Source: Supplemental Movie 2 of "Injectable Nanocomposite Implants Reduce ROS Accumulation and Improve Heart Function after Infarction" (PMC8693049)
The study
The authors encapsulate cardiac cells from the left ventricles of neonatal rats in 2 µl droplets of an extracellular-matrix hydrogel made from decellularized omentum, without gold nanoparticles (pristine) or with them (composite), and study these small implants in culture and as a treatment for mouse hearts.

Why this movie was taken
It is one of three movies of implants tested in an external electric field, 1 or 2 weeks after encapsulation. An implant lies in medium at 37 °C between two carbon rods 1 cm apart and can receive 50 ms square pulses at 1 or 2 Hz, with voltage raised in 1 V steps from 1 V. Single panel, inverted fluorescence microscope, acquired at 100 frames per second; playback speed is not stated. The green signal is not explained in the text available. The printed word "Off" in the first frame probably means that stimulation is off; it is absent from the last frame. Which hydrogel, age, voltage and frequency are shown is not stated. Scale bar 100 µm.

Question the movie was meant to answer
How does the implant behave with and without the external electric field?

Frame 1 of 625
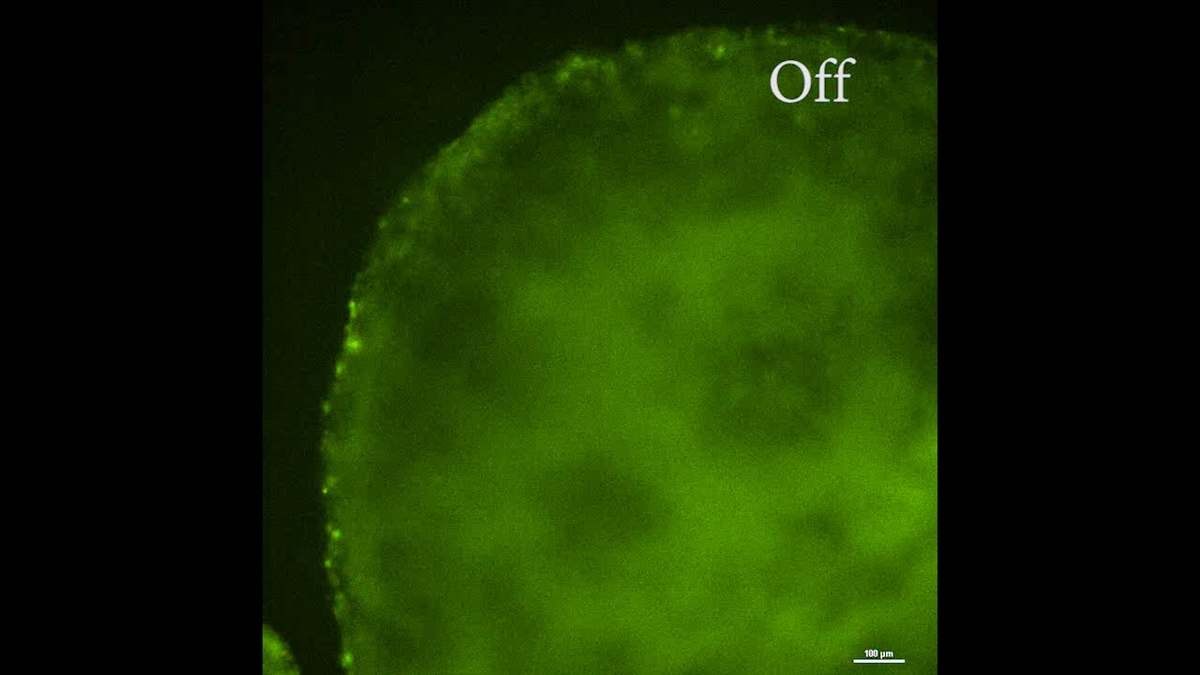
The implant is a small piece of engineered heart tissue: neonatal rat ventricular cells, normally a mix of cardiomyocytes and non-muscle cells such as fibroblasts, living in a droplet of omentum matrix. In cardiac tissue generally, depolarization of the membrane opens L-type calcium channels, the entering calcium releases more from the sarcoplasmic reticulum, and the myofilaments shorten. Gap junctions pass the depolarization on, so connected cells beat together, and neonatal cells can also fire spontaneously. A field pulse should depolarize cells directly. The experiment therefore asks whether the implant's cells are excitable and coupled enough to follow an imposed rhythm, and what they do when left alone.

Here the label indicates no pacing. Cells or small cell clusters stand out as bright points densely lining the implant's curved surface, while the interior gives a patchy glow, probably from cells at many depths blurred together by widefield imaging; the darker patches may hold fewer cells or simply lie out of focus. The signal is probably a calcium indicator, given the 100 frames per second, but a viability stain or other label is possible. One frame gives a baseline only: it cannot tell whether the tissue is quiescent or caught between spontaneous beats.

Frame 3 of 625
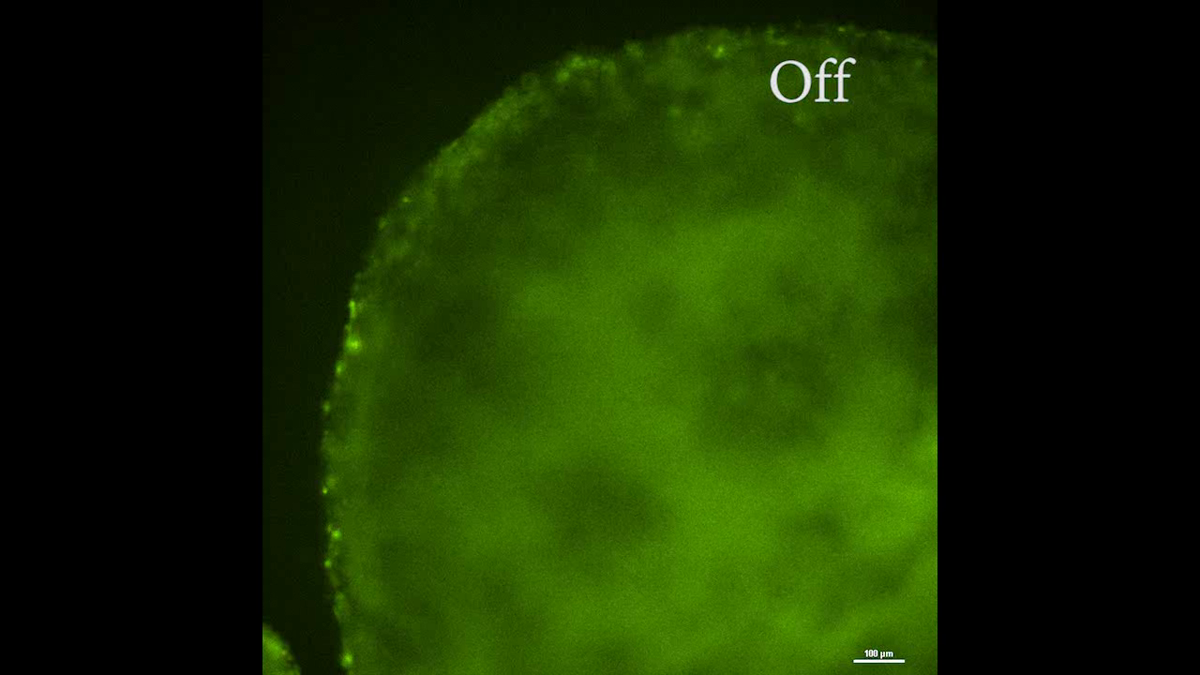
The implant shows no sign of a beat over these two frames. The cells along its rim keep their positions and brightness, and the interior glow neither rises as a whole nor shifts, so there is no visible contraction and, if the dye reports calcium, no visible calcium release. The dark interior patches look slightly crisper, but that is within the video's compression noise.

This says little about excitability yet. Less than a tenth of a second has passed, even if the movie runs in real time at 25 frames per second. In neonatal rat cardiomyocytes generally, a calcium transient takes tens of milliseconds to rise and hundreds to decay, and spontaneous beats are often a second or more apart. The tissue could therefore be truly quiescent without pacing, or simply resting between spontaneous beats; a longer unpaced stretch is needed to tell these apart.

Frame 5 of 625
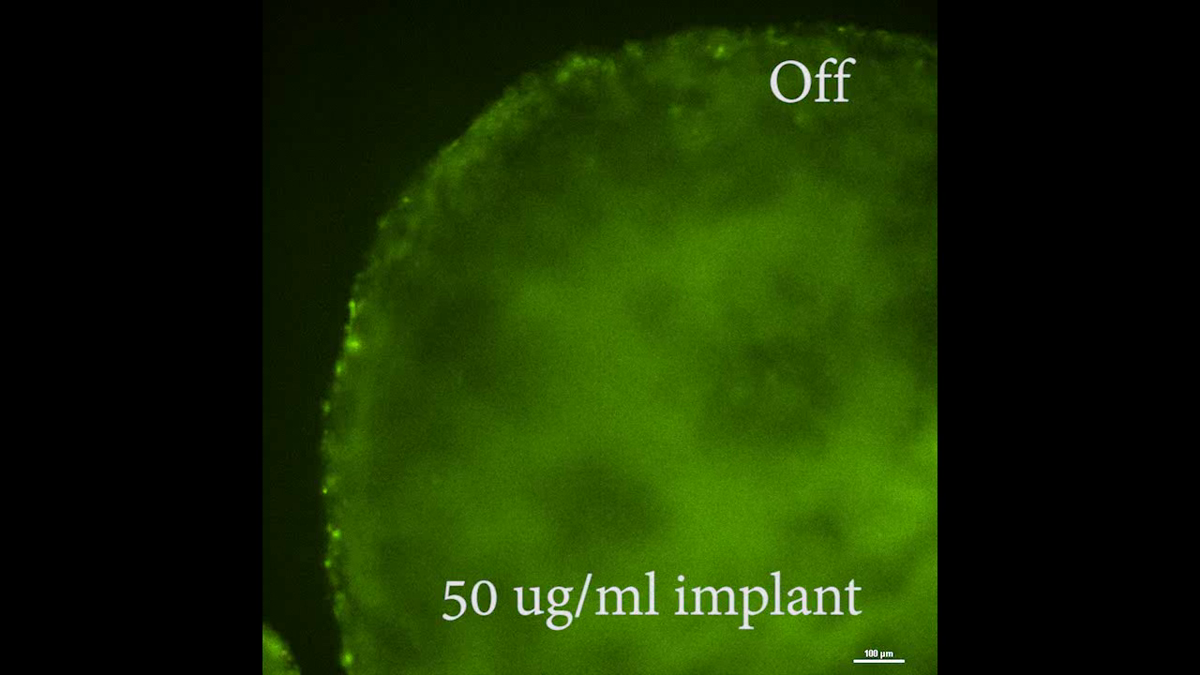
The implant remains at rest: the rim cells and the dark interior patches keep their places, and the glow does not rise, so there is still no visible contraction or calcium release over these first tenths of a second.

What is new is the tissue's identity. The label "50 ug/ml implant" most likely gives the gold nanoparticle concentration, making this a composite implant rather than a pristine one. In other work, gold particles in cardiac gels have been linked to more connexin 43 and better-organized muscle cells, although nonconducting silicon particles had similar effects (PMC7664640). The particles might bridge poorly conducting matrix between cell clusters, or act indirectly by changing adhesion and cell maturation. Gold would not by itself make cells fire; it could help a depolarization recruit neighbours. Nothing here tests that yet, and a gold-specific effect would need comparison with a pristine implant under the same pacing.

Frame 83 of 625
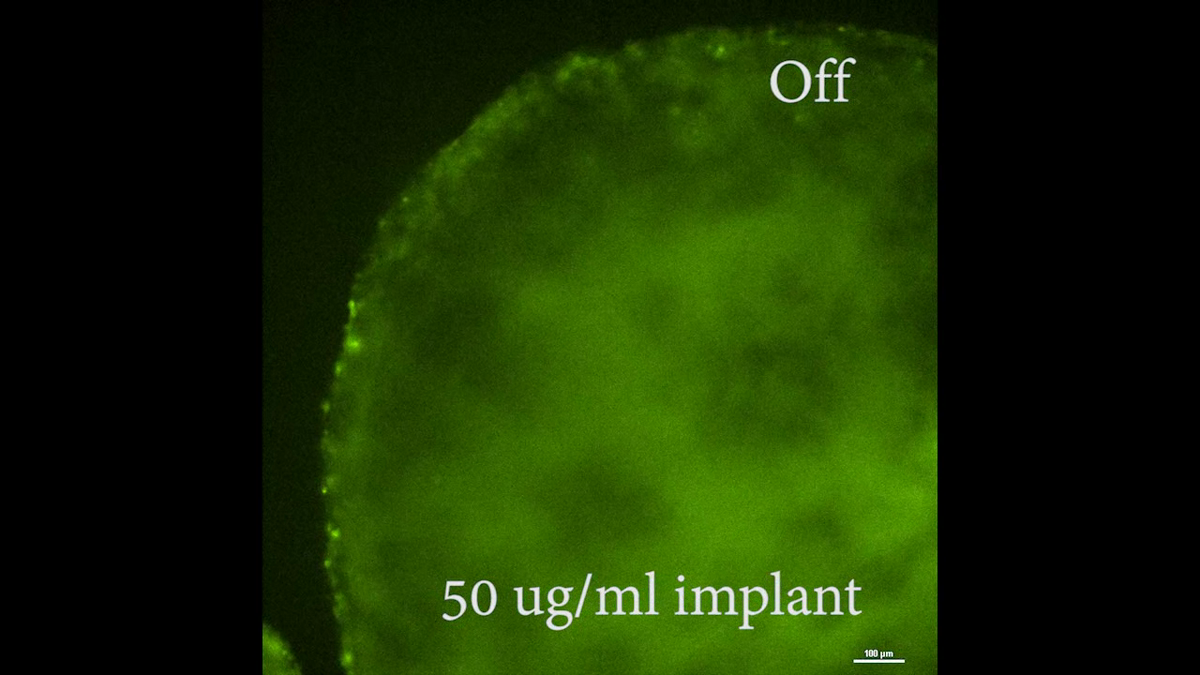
The implant stays quiet without pacing. Its rim cells keep their places to within about a micrometre, the dark interior patches keep their outlines, and the interior glow shows no rise and decay, so the tissue neither contracts visibly nor, if the dye reports calcium, releases calcium in a coordinated wave.

This is stronger evidence than the earlier notes had. About 3.3 s has now passed if the movie plays in real time at 25 frames per second, and a tissue-wide transient, which in neonatal cardiomyocytes generally lasts hundreds of milliseconds, should have shown. Spontaneous beating at 1 Hz or faster is therefore unlikely, though a rhythm slower than one beat every few seconds still fits. Isolated cells deep inside could also fire unseen, because their light is blurred together.

Quiet is not the same as inexcitable. Ventricular cells probably rest here at a stable negative potential, held by inward-rectifier potassium current, with too little pacemaker drive to reach threshold. Poor cell health or weak coupling would look the same until a pulse is given.

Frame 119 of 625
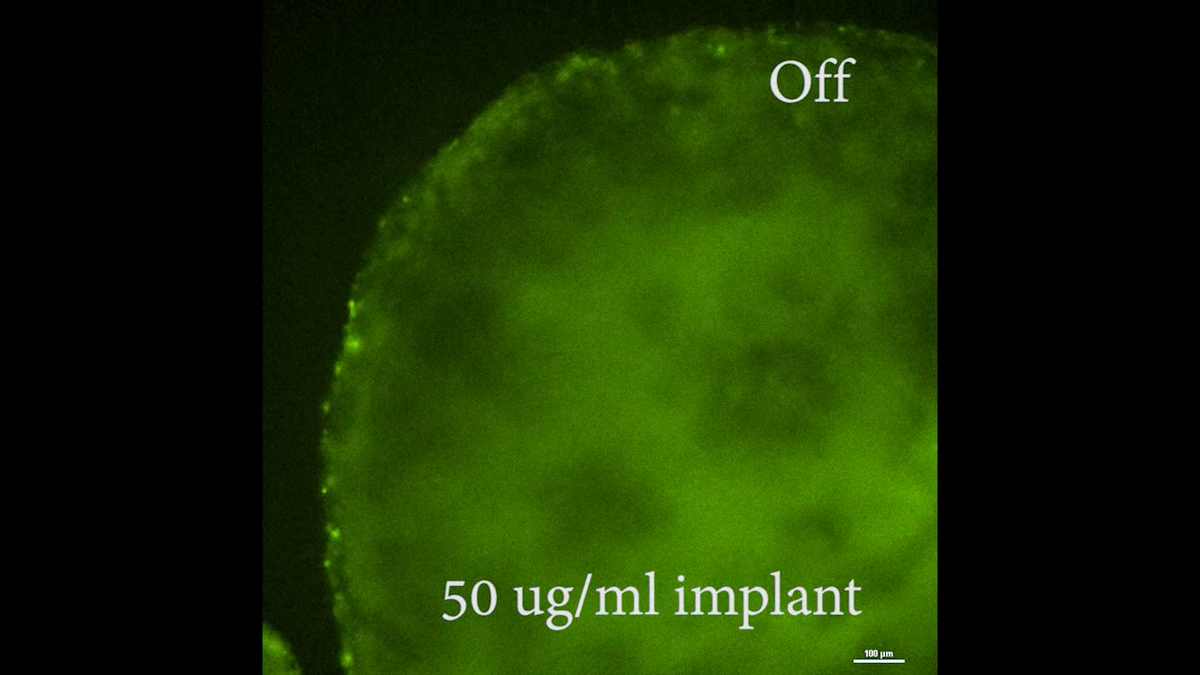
The implant stays at rest without pacing for almost all of this interval. The rim cells stay in place, and the interior glow follows a flat or slightly sinking baseline, so no coordinated contraction or calcium release is visible. In the last two frames, however, the glow begins to rise by a little under 1%, several times its resting jitter. The rise is clearest near the large dark patch and under the upper rim, and the rim has not moved. It could be the start of calcium release; two frames cannot prove that.

The preceding quiet lasted about 4.7 s if the movie plays in real time at 25 frames per second, so spontaneous beating at 0.5 Hz or faster becomes unlikely. The gold at this dose, if that is what the label means, is not visibly driving a rhythm by itself. A steady baseline also helps the test, because later responses spaced at the pacing interval would be hard to mistake for spontaneous beating.

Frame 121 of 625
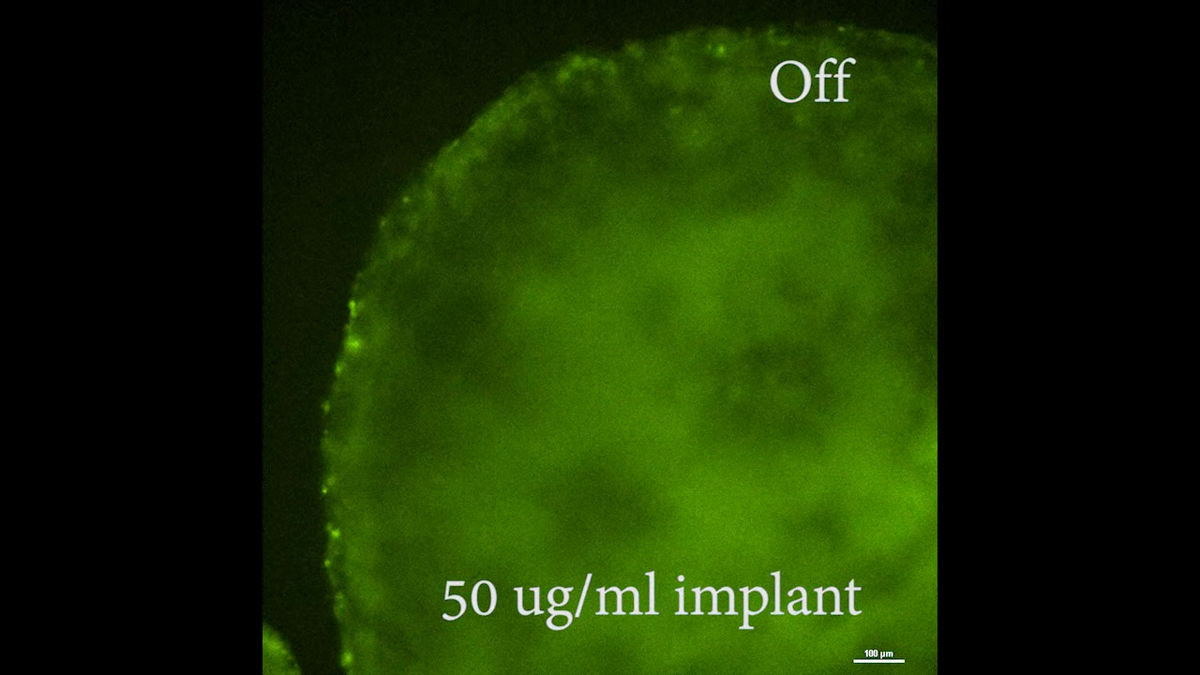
The implant is firing: its glow climbs broadly through the tissue within two frames, adding about 1.3% to the interior's brightness, while the cell-free medium hardly changes. That is the pattern expected if the dye reports calcium and coupled or simultaneously excited cardiomyocytes release it together. The rim is only beginning to move inward, by well under a micrometre, so the brightening leads the motion and is not simply caused by it. This supports a calcium indicator, because calcium must bind troponin before the myofilaments can shorten.

The rise is not quite simultaneous. Tissue around the large dark patch and under the upper rim is already nearly at its plateau, while part of the left rim and the centre are still climbing. The field may excite some regions first, or excitation may travel slowly between clusters.

The label still reads "Off". The beat could therefore be spontaneous, or the first pulse may have come slightly before the label changes. One beat cannot decide; regular repetition would.

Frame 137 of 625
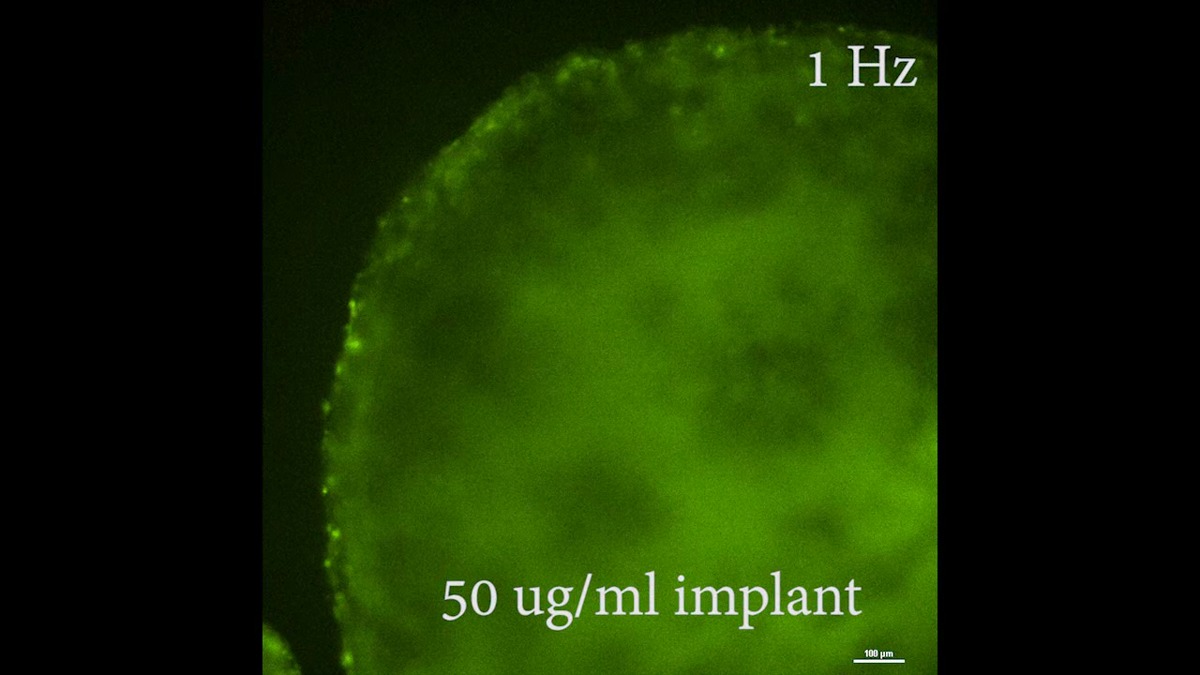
The implant completes one contraction in this interval. The rim cells are drawn inward by roughly 3 to 4 µm, reach their furthest point a few frames after the glow levels off, and then move most of the way back as the glow decays. The myofilaments have shortened in response to the release that began in the last note, and SERCA and sodium-calcium exchange are probably now clearing calcium and letting them relax. In stem-cell cardiomyocytes too, motion starts only after calcium has begun to rise (PMC5754453).

The edge of the neighbouring piece moves the opposite way, toward its own interior. Stage movement or a focus jump would not pull both edges away from the gap between them, so both pieces are contracting, probably driven by the same field.

The label changes to "1 Hz" just as contraction passes its peak. The first pulse probably came before the label rather than the tissue anticipating it. Because the field can depolarize many cells at once, synchrony alone would not prove gap-junction coupling.

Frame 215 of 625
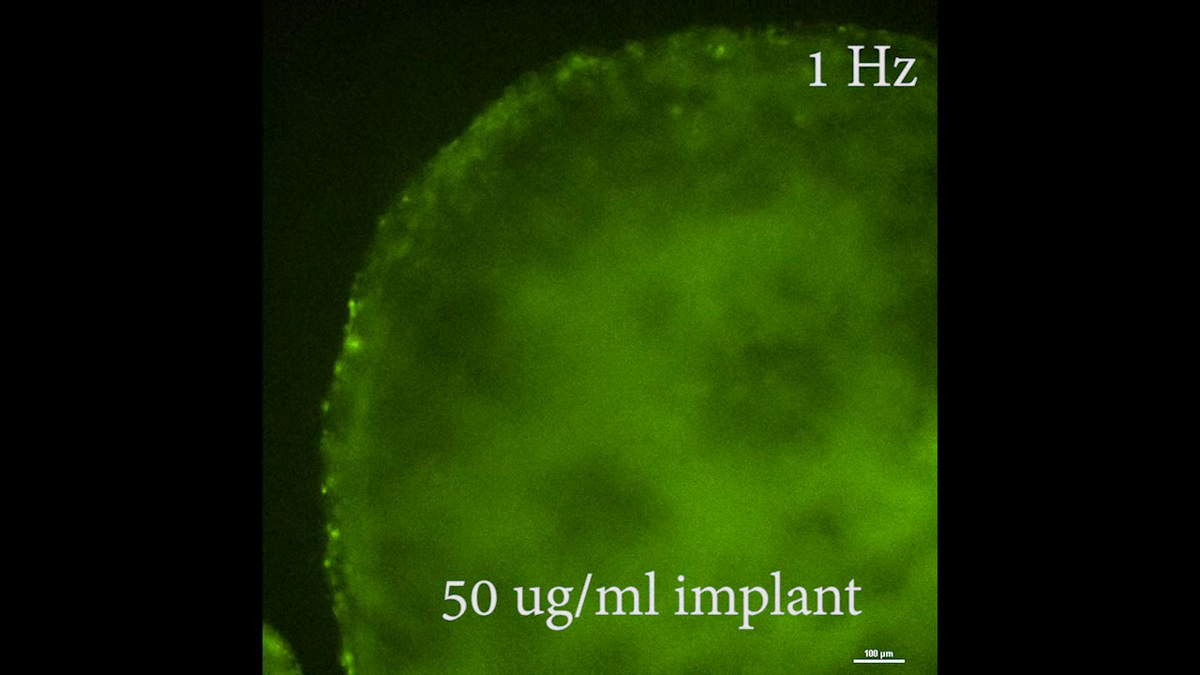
The implant now beats with the 1 Hz pacing. Three more times the glow rises through most of the tissue within a few frames, holds briefly and decays, and each time the rim cells move inward by about 2 µm and back. The beats begin near frames 144, 169 and 194, so together with the first beat they recur about every 25 frames. If the pulses are truly at 1 Hz, each movie frame lasts about 40 ms and the movie plays in real time.

On that clock the glow leads the motion by about 0.1 s, the order expected of excitation-contraction coupling: calcium release first, cross-bridge cycling after. Decay takes several tenths of a second, in the usual range for clearance by SERCA and sodium-calcium exchange.

These beats are smaller than the first. The glow does not fall fully to its earlier resting level before the next pulse, so some calcium may remain in the cytosol, and the first release may also have drawn on stores filled during rest. The field is therefore above threshold for much of this tissue.

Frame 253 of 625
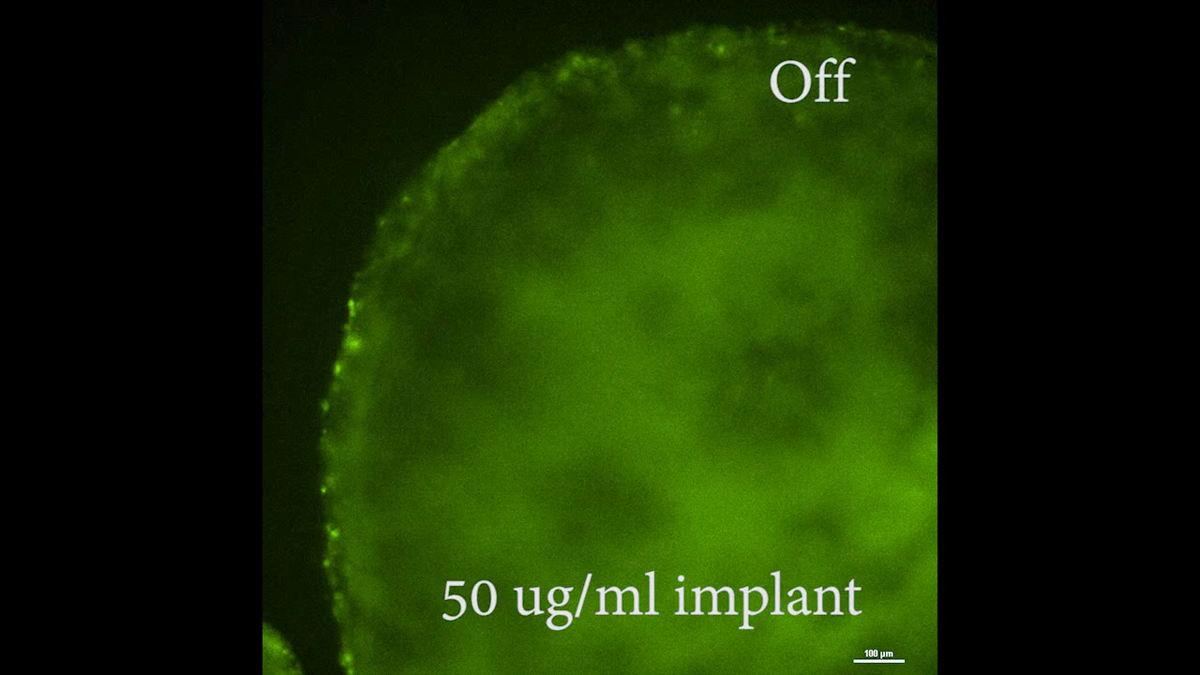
The implant gives a fifth beat and then stops. The glow rises near frame 220, the rim is pulled inward by about 2 µm and relaxes, and the glow loses half its rise in about 0.3 s and nearly all of it within about 0.6 s. This is the decay expected as SERCA refills the sarcoplasmic reticulum and sodium-calcium exchange carries the rest out.

Another beat was due near frame 245 and does not come, although the label turns to "Off" only a few frames later. The first beat also came before its label, so the printed labels probably lag the real pulses by about a third of a second. Five beats in the five-second train fit one response per pulse.

The tissue falls quiet at once rather than continuing at its own rate. The rhythm was therefore imposed by the field, not a spontaneous one that happened to match it. After the beat the rim settles slightly outside its earlier diastolic position, probably because tension held between paced beats is being released.

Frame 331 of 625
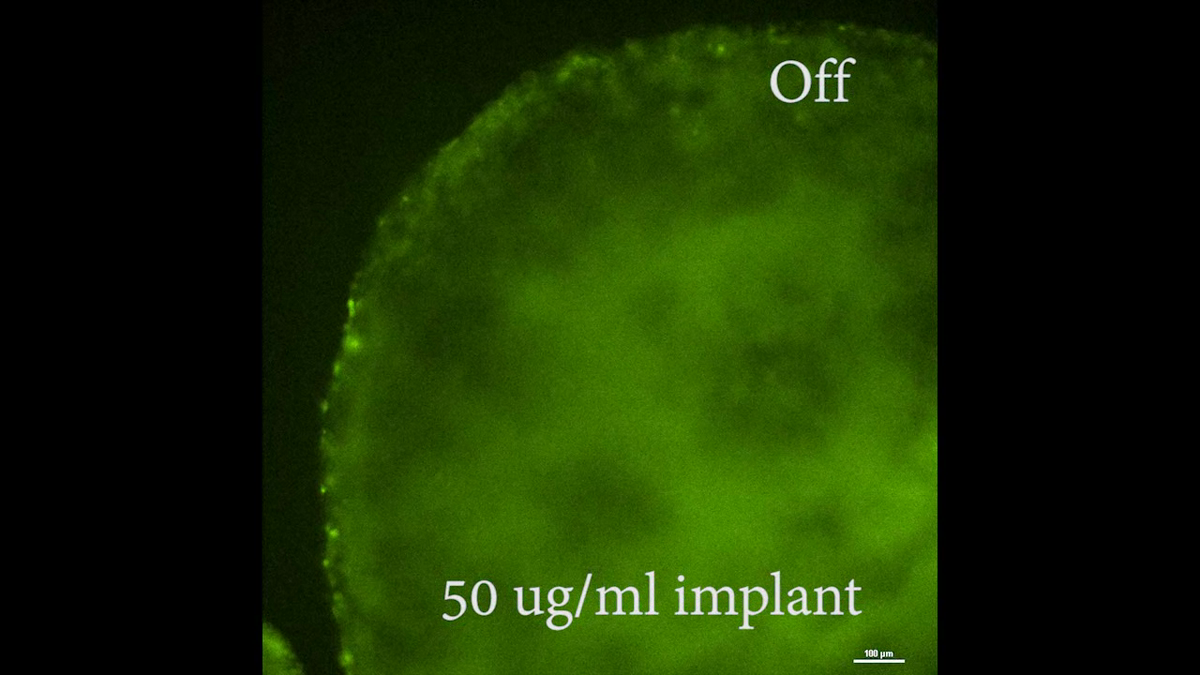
The implant stays quiet after pacing ends. No tissue-wide rise or inward pull of the rim interrupts about 3 s without pulses. The glow sinks by roughly 1%, which could be residual calcium being cleared, bleaching, or both. Over the same time the rim creeps outward by about a micrometre, and the neighbouring piece's edge creeps toward it. Opposite movements rule out simple stage drift and fit slow relaxation or swelling of the gel, though the cause is not shown.

The tissue therefore shows no after-beats. In cardiac cells generally, pacing that overloads the sarcoplasmic reticulum can cause spontaneous calcium release, and sodium-calcium exchange then carries an inward current that can trigger extra beats. Five paced beats at 1 Hz did not visibly do that here.

This fits ventricular cells that are excitable but have little pacemaker drive of their own. It contrasts with neonatal rat cultures that follow pacing and then return to a spontaneous rhythm (PMC3614864).

